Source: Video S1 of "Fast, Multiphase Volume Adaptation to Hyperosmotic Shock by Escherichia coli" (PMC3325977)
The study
The authors raise the osmolality around living E. coli cells fixed to a coverslip in a flow chamber, and use fluorescence imaging to measure the size of single cells over time during the shock and afterwards.

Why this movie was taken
It is the raw recording of one cell before and during a shock. The cell goes from an isosmotic buffer (10 mM Tris-HCl with 150 mM sucrose) to the same buffer with 620 mM sucrose; the buffer lacks osmoprotectants, to separate passive water movement from active solute uptake. EGFP fills the cytoplasm; the dye FM4-64 marks the outer membrane and is used for the total cell outline. The strain is probably YD133 (K12-derived) with plasmid pWR20. Frames are greyscale, one panel, unlabelled, alternating between the two signals; the caption gives one frame every 1.6 s. Many frames in the file are duplicates. No clock or scale bar; the camera's effective pixel was 80 nm, but the file may be rescaled.

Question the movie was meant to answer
Do the size and shape of the cytoplasm and of the whole cell change when sucrose is added, and if so how and when?

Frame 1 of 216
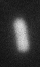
This *E. coli* cell is a pressurised, two-compartment rod: the inner membrane encloses the cytoplasm, and outside it lie the thin periplasm, the peptidoglycan wall and the outer membrane. Cytoplasmic ions, metabolites and macromolecules outweigh the external solutes, so water tends to enter until turgor, borne by the stretched wall (with help from the stiff outer membrane), balances the osmotic difference. Water crosses the inner membrane quickly through the lipid and aquaporin. Sucrose passes the outer-membrane porins slowly and the inner membrane hardly at all, so the jump to 620 mM should draw water out of the cytoplasm. Without osmoprotectants to import, the cell has little means of winning it back quickly. The experiment asks whether cytoplasm and envelope shrink together or the inner membrane pulls away from the wall.

The cell now appears turgid and unshocked. Signal fills the rod rather than outlining it, so this is almost certainly the EGFP image, reporting the cytoplasm. EGFP reaches both rounded poles and both flanks, with no gap or indentation wide enough to resolve and no constriction at midcell; the fine mottling is probably noise. Since the outer membrane is not shown here, how closely the cytoplasm fits the envelope has to wait for an FM4-64 frame.

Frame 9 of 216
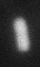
The cell is still holding its water: cytoplasm and envelope keep their size across the interval, with EGFP differing only by flicker between its exposures, so nothing yet indicates that the sucrose jump has reached it. FM4-64 now supplies the missing outline, a smooth, closed outer membrane around the whole rod with no band across midcell that would suggest a septum. The contrast with this rim confirms that the first image was EGFP.

EGFP follows the rim along both flanks and into both poles, as expected if turgor presses the inner membrane against the wall. The rim extends slightly beyond the EGFP, most noticeably at one pole, but this is not evidence of plasmolysis: the healthy periplasm is only tens of nanometres thick, below optical resolution, and EGFP dims where the rounded cytoplasm thins. That offset is the baseline; a real retraction should widen it or indent the EGFP while the rim stays put.

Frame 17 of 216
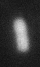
The cell still shows no clear loss of water. EGFP reaches into both poles and along both flanks in each exposure, and FM4-64 keeps the same smooth, closed outline, so turgor is probably still holding the inner membrane against the wall. The cytoplasm looks very slightly slimmer along one flank by the end, but this is no larger than the blur and small shifts between exposures, and the EGFP has not brightened as it might if water loss were concentrating it. This could be the first trace of shrinkage, but only a continuing trend would show that.

The repeated FM4-64 images add a useful baseline: the rim varies patchily from one exposure to the next without the envelope changing size, so an isolated faint stretch of rim should not be read as membrane damage or detachment. Either the concentrated sucrose has not yet reached the cell, or its effect is still too small to resolve.

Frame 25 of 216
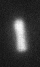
The sucrose jump has almost certainly reached the cell, and water is leaving. EGFP fills the full width in its first two exposures, then abruptly becomes slimmer and brighter; by the last exposure it has lost roughly a fifth of its width but only 2–3% of its length. Brightening with shrinkage fits retained protein concentrated into less water; leakage or simple bleaching would dim it. Most of the narrowing falls between two successive EGFP exposures, about 3 s apart at the nominal rate, fitting passive water efflux down the new osmotic gradient.

The envelope follows a step behind. FM4-64 still shows the full outline between the last full-width and first slim EGFP images, and in its next exposure it has narrowed by only about a tenth although the cytoplasm is already close to its slimmest. Probably turgor falls, the stretched wall recoils, and continued water loss drags the attached layers inward. Any gap at the flanks during this lag is too small and brief to call plasmolysis. One flank moves in while the other stays put, perhaps because the cell is held to the coverslip along that side.

The slight slimming suspected earlier was not the onset, since the cytoplasm was still full width afterwards.

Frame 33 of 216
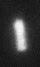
The envelope now finishes following the cytoplasm inward. FM4-64 narrows further at the start of this interval, to a little over a fifth below its original width, and its outline is about a tenth shorter than before the shock. The dye rims lie so close that the lumen is partly filled by blur. The whole cell has therefore shrunk, not only its cytoplasm, probably because sucrose crosses the outer membrane slowly and at first draws water from the periplasm as well.

The fast water loss from the cytoplasm has largely stopped. EGFP stays slim and bright, at about two-thirds of its original volume, and further shortening is only 1–2%, so the trapped ions and macromolecules are probably near osmotic balance with the sucrose. Nothing suggests swelling back.

FM4-64 lies no farther from EGFP at either pole or along the flanks than it did before the shock, which argues against plasmolysis at this stage. The rod is slightly waisted near midcell in both signals, so slack wall and both membranes probably bend in together there.

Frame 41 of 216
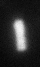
The fast water loss is over, and the cytoplasm keeps about the volume it fell to, probably in osmotic balance with the sucrose. EGFP width is almost unchanged and its signal is retained, so the inner membrane is still holding its protein. The cytoplasm is not completely static, however: it has crept to about 5% shorter than before the shock, a shift of 1–2% in this interval that only just exceeds the scatter.

The envelope has stopped narrowing and may be starting to relax outward. FM4-64 is slightly wider than at its narrowest, though still about a fifth slimmer than the turgid cell, and its two flanks are separate again through midcell. A slow entry of sucrose and water into the periplasm could let the elastic wall recoil in this way, but the change is still small. The sudden darkening of the background affects both signals at once and is a change in illumination or display, not lost membrane. FM4-64 reaches past EGFP most clearly at the same pole as before, and neither pole has a gap beyond its pre-shock value.

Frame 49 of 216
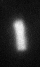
The cytoplasm begins to change shape without a clear change in volume. EGFP shortens by another 2–3%, to about 8% below its pre-shock length, with both ends drawing in; the trend runs through successive exposures and exceeds their scatter, so it is not blur. Its width holds or rises very slightly, which roughly offsets the lost length, and its signal is retained. Water is therefore probably near balance, while the cytoplasm rearranges inside the envelope.

The envelope is widening again. FM4-64 has regained part of the width lost in the shock while its length stays nearly constant, so the shortening of EGFP is not a tilt of the whole cell. Sucrose leaking slowly through the porins, with water following it into the periplasm, would relieve the inward pull and let the wall recoil; the movie does not report sucrose directly. The distance between EGFP and FM4-64 at the two poles is growing, but only back toward its pre-shock value. A faint FM4-64 band across midcell in one exposure is not repeated and is best read as noise.

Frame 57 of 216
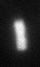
The cytoplasm goes on shortening slowly inside an envelope that is widening. EGFP is now about 9% shorter than before the shock, and FM4-64 has recovered roughly a third of the width it lost. EGFP remains bright and its estimated volume is little changed, so this looks like a redistribution of the same cytoplasm, not a new loss or gain of water.

The shallow hollow along one flank just past midcell is unlikely to be a new detachment of the inner membrane. It is only a few tens of nanometres deep, and the rod has been slightly waisted in this region since the shock. A dent shared by the slack wall and both membranes is the simpler explanation, although a very thin periplasmic pocket cannot be resolved.

At the pole with the larger offset, FM4-64 stands about as far from EGFP as it did before the shock. The gap has reopened from its smallest value, when the envelope was drawn tight, so it does not yet show true polar plasmolysis.

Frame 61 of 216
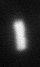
The cytoplasm starts to end obliquely at the pole where the dye offset was smaller. EGFP is now cut back on one shoulder there in both new exposures, whereas this end was square after the shock, while FM4-64 still closes in a symmetric cap. The inner membrane is therefore probably beginning to come away from one side of that polar wall. The step is still less than the blur, but its direction repeats.

The slow change of shape continues alongside it: the cytoplasm is about 10% shorter than before the shock and slightly wider than at its slimmest, and the envelope is regaining width too. At constant volume, a cytoplasm that widens with its envelope must shorten, which would tend to pull its ends away from the poles.

The hollow just past midcell remains shallow. Its apparent fading and return between exposures are within the noise and give no evidence that the inner membrane is moving there. EGFP stays bright and continuous, so the membrane still holds its contents.

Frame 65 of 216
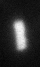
The cytoplasm keeps withdrawing along the cell axis while the rod widens. EGFP is about 11% shorter than before the shock, and the oblique cut on one shoulder of the lower-offset pole is present in both new exposures. FM4-64 closes symmetrically around that pole and does not follow, which points to the inner membrane and not the whole envelope. The distance between the two signals there has returned to about its pre-shock value, having been smallest when the envelope was drawn tight.

Cytoplasm and envelope are both wider than at their slimmest, and their flanks remain close together. The lateral attachment therefore seems to hold, so the re-expanding wall probably carries the cytoplasm outward with it and the lost length is paid for by added width. Estimated cytoplasmic volume is little changed and EGFP signal is retained, giving no sign of leakage or volume recovery.

The hollow near midcell remains shallow. Its changing outline from one exposure to the next is within noise, and a slight bend shared by slack wall and both membranes still fits it best.

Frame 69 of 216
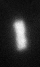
Local plasmolysis is becoming recognisable at one pole. EGFP has retreated there to about 12% below its original total length, while FM4-64 keeps its position, so the space between them is now slightly wider than before the shock. The end remains cut back on the same shoulder, inside a rounded outer cap. Buffer and sucrose probably fill the enlarged periplasm at this end. The gap at the opposite pole, which was larger from the start, has not grown beyond its baseline.

The flanks behave differently: EGFP and FM4-64 stay close together as both slowly regain width. The inner membrane thus seems to detach at an end while remaining held along the sides, and the cytoplasm becomes shorter and wider with little net change in volume. EGFP signal is retained, so the membrane has not become leaky.

The hollow past midcell looks weaker in one exposure and shallow in the next, as a small stable irregularity sampled through noise would. No distinct periplasmic pocket is resolved there.

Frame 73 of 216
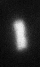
The retreat of the cytoplasm from one pole continues. EGFP is about 12–13% shorter than before the shock, its end at that pole is cut back on the same shoulder in both new exposures, and FM4-64 still closes in a full cap beyond it. The repeated mismatch between a slanted cytoplasm and a symmetric envelope favours local detachment of the inner membrane over a tilted cell, which would slant both.

The cytoplasm stays wider than at its slimmest and its signal is retained, so its trapped solutes are probably still balancing the sucrose. What changes is mainly its shape.

The flank hollow is barely detectable at first and then clearer, but its average depth matches earlier intervals and it is not deepening. FM4-64 narrows around midcell with faint signal crossing the cell in its later exposure, and a slight bend shared by slack wall and both membranes could explain both. The crossing signal is not good evidence for a septum, because EGFP continues unbroken through midcell.

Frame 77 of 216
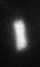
The cytoplasm is now about 13% shorter than before the shock, and the pole from which it is withdrawing is clear in each exposure. EGFP there ends in a slant, cut back on the usual shoulder, and FM4-64 closes beyond it with a gap larger than its pre-shock value. The inner membrane is therefore probably peeling from that polar wall, with the enlarged periplasm filling from outside. The slight unevenness at the opposite pole is different: EGFP shows no consistent slant there, and the small nick is within noise.

The rod continues to regain width in both signals, which compensates for much of the lost length, so estimated cytoplasmic volume shows no clear trend. EGFP signal is retained, and no leakage is visible.

The hollow past midcell stays shallow, and FM4-64 also bends gently inward along that flank. This fits a dent shared by envelope and inner membrane, though a very thin pocket cannot be excluded.

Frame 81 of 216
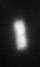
The withdrawn inner membrane keeps its slanted end at one pole, and the cytoplasm pauses at about 13% below its original length. EGFP is cut back on the same shoulder in both new exposures even where its edge looks smoother, and FM4-64 still closes in a rounded cap beyond it. The retraction at this pole is thus lasting, whereas the slight nick at the opposite pole has gone and was probably noise.

EGFP and FM4-64 both remain wider than just after the shock, and the flanks stay close together. The cytoplasm seems to be held along the sides but released at one end. EGFP signal is retained and estimated volume shows no clear change, so the trapped solutes are probably still balancing the sucrose.

The flank hollow is faint in both exposures and is not growing into a plasmolysis pocket. A faint FM4-64 arc near midcell appears only once, beside unbroken EGFP, and is probably noise.

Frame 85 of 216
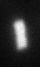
The cytoplasm resumes its slow withdrawal from one pole. EGFP is about 14% shorter than before the shock, and its end keeps the slant on the usual shoulder while FM4-64 holds its rounded cap beyond it. The gap at this pole is now clearly larger than its pre-shock value, whereas the gap at the opposite pole has only returned to about where it began. Plasmolysis is therefore mainly one-sided.

The rod goes on regaining width. FM4-64, which had lost over a fifth of its width, is now about an eighth below the turgid value, and EGFP has widened with it. Elastic recoil of the wall as sucrose and water slowly enter the periplasm would produce this without any uptake of solute into the cytoplasm. EGFP signal is retained and the loss of length is largely offset by width, so no net water movement across the inner membrane can be resolved.

The hollow past midcell remains shallow, with FM4-64 bending gently along the same flank in one exposure.

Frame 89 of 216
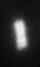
The inner membrane continues to draw back from one pole. EGFP is now about 15% shorter than before the shock, with the loss in this interval at the end that is cut obliquely. The slant is present in both new exposures even though its edge looks smoother in one, and FM4-64 closes smoothly around that pole without sharing it. This combination argues for local plasmolysis and against a dent in the whole envelope.

The sides of the cell tell the complementary story: EGFP and FM4-64 remain close together and wider than just after the shock. The cytoplasm is becoming a shorter, stouter rod, which keeps its estimated volume nearly constant. Its retained EGFP signal shows that detachment has not been accompanied by leakage.

The flank hollow remains shallow. FM4-64 bends inward there at first and then runs straighter, a difference within the noise of that dim rim.

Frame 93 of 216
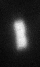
The cytoplasm pauses in its withdrawal, at about 15% below its pre-shock length. At the affected pole EGFP still ends farther back on one shoulder, although in the current exposure it looks squarer because a dimmer band borders the bright end. That band may be a thin tongue of cytoplasm still attached near the pole while the bulk has drawn back, or out-of-focus light from a sloping end; the image cannot separate them. FM4-64 closes beyond it with a gap larger than before the shock, so the retraction itself no longer rests on the exact outline in one exposure.

Both signals hold the width they have regained, and EGFP signal is retained. No net water movement can be resolved across the inner membrane.

The flank hollow remains shallow. FM4-64 there is too faint and patchy, especially in its second exposure, to separate a shared dent from a very thin periplasmic pocket.

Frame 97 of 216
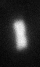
The partly detached cytoplasm holds its place for the moment. EGFP stays about 15% shorter than before the shock, and at the affected pole it ends obliquely in both new exposures, cut back on the same shoulder, first with a ragged edge and then as a smoother, dimmer slope. FM4-64 closes in a rounded cap around that pole without a matching slant, and the gap remains wider than before the shock. A lasting retraction of the inner membrane from that polar wall fits this better than a tilted cell.

The rod is still edging wider in EGFP, and its signal shows no sign of leakage. The cytoplasm is probably still balanced against the sucrose, since length and width together give no clear change in volume.

The flank hollow stays shallow, and FM4-64 there is too faint to show in these exposures whether the envelope shares it.

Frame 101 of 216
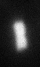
The cytoplasm shortens again, to about 16% below its original length, and keeps its uneven fit against the envelope. EGFP shows the oblique end in both new exposures, on the same shoulder, while FM4-64 again closes around that pole in a rounded cap. Buffer and sucrose probably fill the widened periplasm there.

At the opposite pole EGFP seems to end farther back in the current exposure, but both ends move the same way, so most of this is a shift of the whole cell between images. Only a small part is real shortening.

The sides remain closely apposed, and both signals are wider than earlier after the shock. The re-expanding envelope seems to carry the cytoplasm outward with it, so that width replaces length at nearly constant volume. EGFP signal is retained. The flank hollow is still shallow, with no resolved pocket between EGFP and FM4-64.

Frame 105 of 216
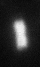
The cytoplasm continues to shorten, now to about 17% below its pre-shock length, while the cell as a whole does not. EGFP is cut back on the same shoulder in both exposures at the affected pole, ending in a dimmer, ragged slope, and FM4-64 extends beyond it by more than it did before the shock. A thin tongue of cytoplasm or slight defocus may produce the dim edge, but neither would make the cytoplasm shorten steadily within an envelope of nearly constant length. Progressive polar retraction of the inner membrane is the better explanation.

The apparent jump at the opposite pole has reversed, which confirms that it was mainly a whole-cell shift. EGFP and FM4-64 keep slowly regaining width, with their flanks close together. The EGFP signal is retained, and the cytoplasm is probably still near osmotic balance.

The flank hollow remains shallow, with FM4-64 too faint there to separate a shared dent from a thin pocket.

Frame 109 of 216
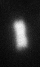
The cytoplasm has become a shorter, stouter rod inside a recovering envelope. EGFP is now about 18% shorter than before the shock, yet only about 9% slimmer, compared with a fifth at its slimmest. Its estimated volume, roughly two-thirds to seven-tenths of the original, has changed little since the fast loss, and its signal is retained. The cell has therefore mainly changed shape since the fast loss; it has not clearly won water back into the cytoplasm.

FM4-64 has regained more than half of its lost width and closes in a rounded cap at each pole. At the affected pole it now stands clearly farther from EGFP than before the shock, the mark of polar plasmolysis. The end tapers into a dim lobe, with less slant than before as the rest of the edge draws back too. The other pole has a gap only slightly above its baseline.

The flanks have stayed close together throughout, apart from the shallow irregularity past midcell, which is unchanged in depth. Probably the periplasm is taking up sucrose and water and the wall is springing outward, carrying the attached sides of the cytoplasm with it and drawing its end from the pole.

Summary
Turgor keeps an *E. coli* rod inflated; sucrose crosses the inner membrane poorly, so a jump outside draws water out. Times are nominal (1.6 s per frame). The notes stop at frame 109; later frames are used here only to check the trend.

Until frame 21 (32 s), EGFP filled the rod inside a smooth FM4-64 outline. Between frames 21 and 25 (32–38 s), the cytoplasm lost about a fifth of its width but only 2–3% of its length, and brightened as retained protein became concentrated. The outer membrane followed a step behind, narrowing by over a fifth by about frame 26. Cytoplasmic volume fell to roughly two-thirds.

A slow second phase followed. By frame 109 (173 s) the cytoplasm was about 18% shorter than at the start, but had widened again to about 9% below its original width, so its volume changed little. From about frame 59 its end was cut obliquely at one pole, and the gap to FM4-64 there then grew past its pre-shock value: polar plasmolysis. Meanwhile the envelope regained width. EGFP signal was retained, so the membrane held its contents. Both trends continue to the end of the file.

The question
Answered for this cell. Both compartments shrink, almost at once and mainly in width, with the cytoplasm leading. They then part. The whole-cell outline recovers from about 78% of its original width to 90% at frame 109 and about 96% by the end. The cytoplasm widens with it but keeps shortening, mainly from one pole, to about 72% of its original length by the end, and shows no clear volume recovery. The flanks stay close together. Volumes are estimates from blurred outlines. The shallow flank hollow stays too small to tell a shared dent from a thin periplasmic pocket, and the envelope's volume is not measured here.

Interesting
1. The envelope shrank with the cytoplasm and then recovered alone. Sucrose may cross the outer membrane slowly, pulling water from the periplasm at first, then leak in and let the wall spring back. Sure of the recovery, not of the cause. Compare solutes too large for porins, and porin mutants.

2. The cytoplasm shortened as it widened, at nearly constant volume. The recovering wall may carry the attached flanks outward, so that the end must leave the pole. Sure of the shape change, since the envelope did not shorten with it; moderately sure of the link. Label inner membrane and periplasm in three dimensions, across many cells.

3. Detachment was mainly at one pole and began on one shoulder. Weaker membrane–wall attachment or a difference in pole age could explain this. In other work, shocked *E. coli* also plasmolysed, and the outer membrane then still pulled on the wall (PMC8418109). Sure of the asymmetry here, but it is one cell. Track pole age and repeat the shock to see whether the same site yields.

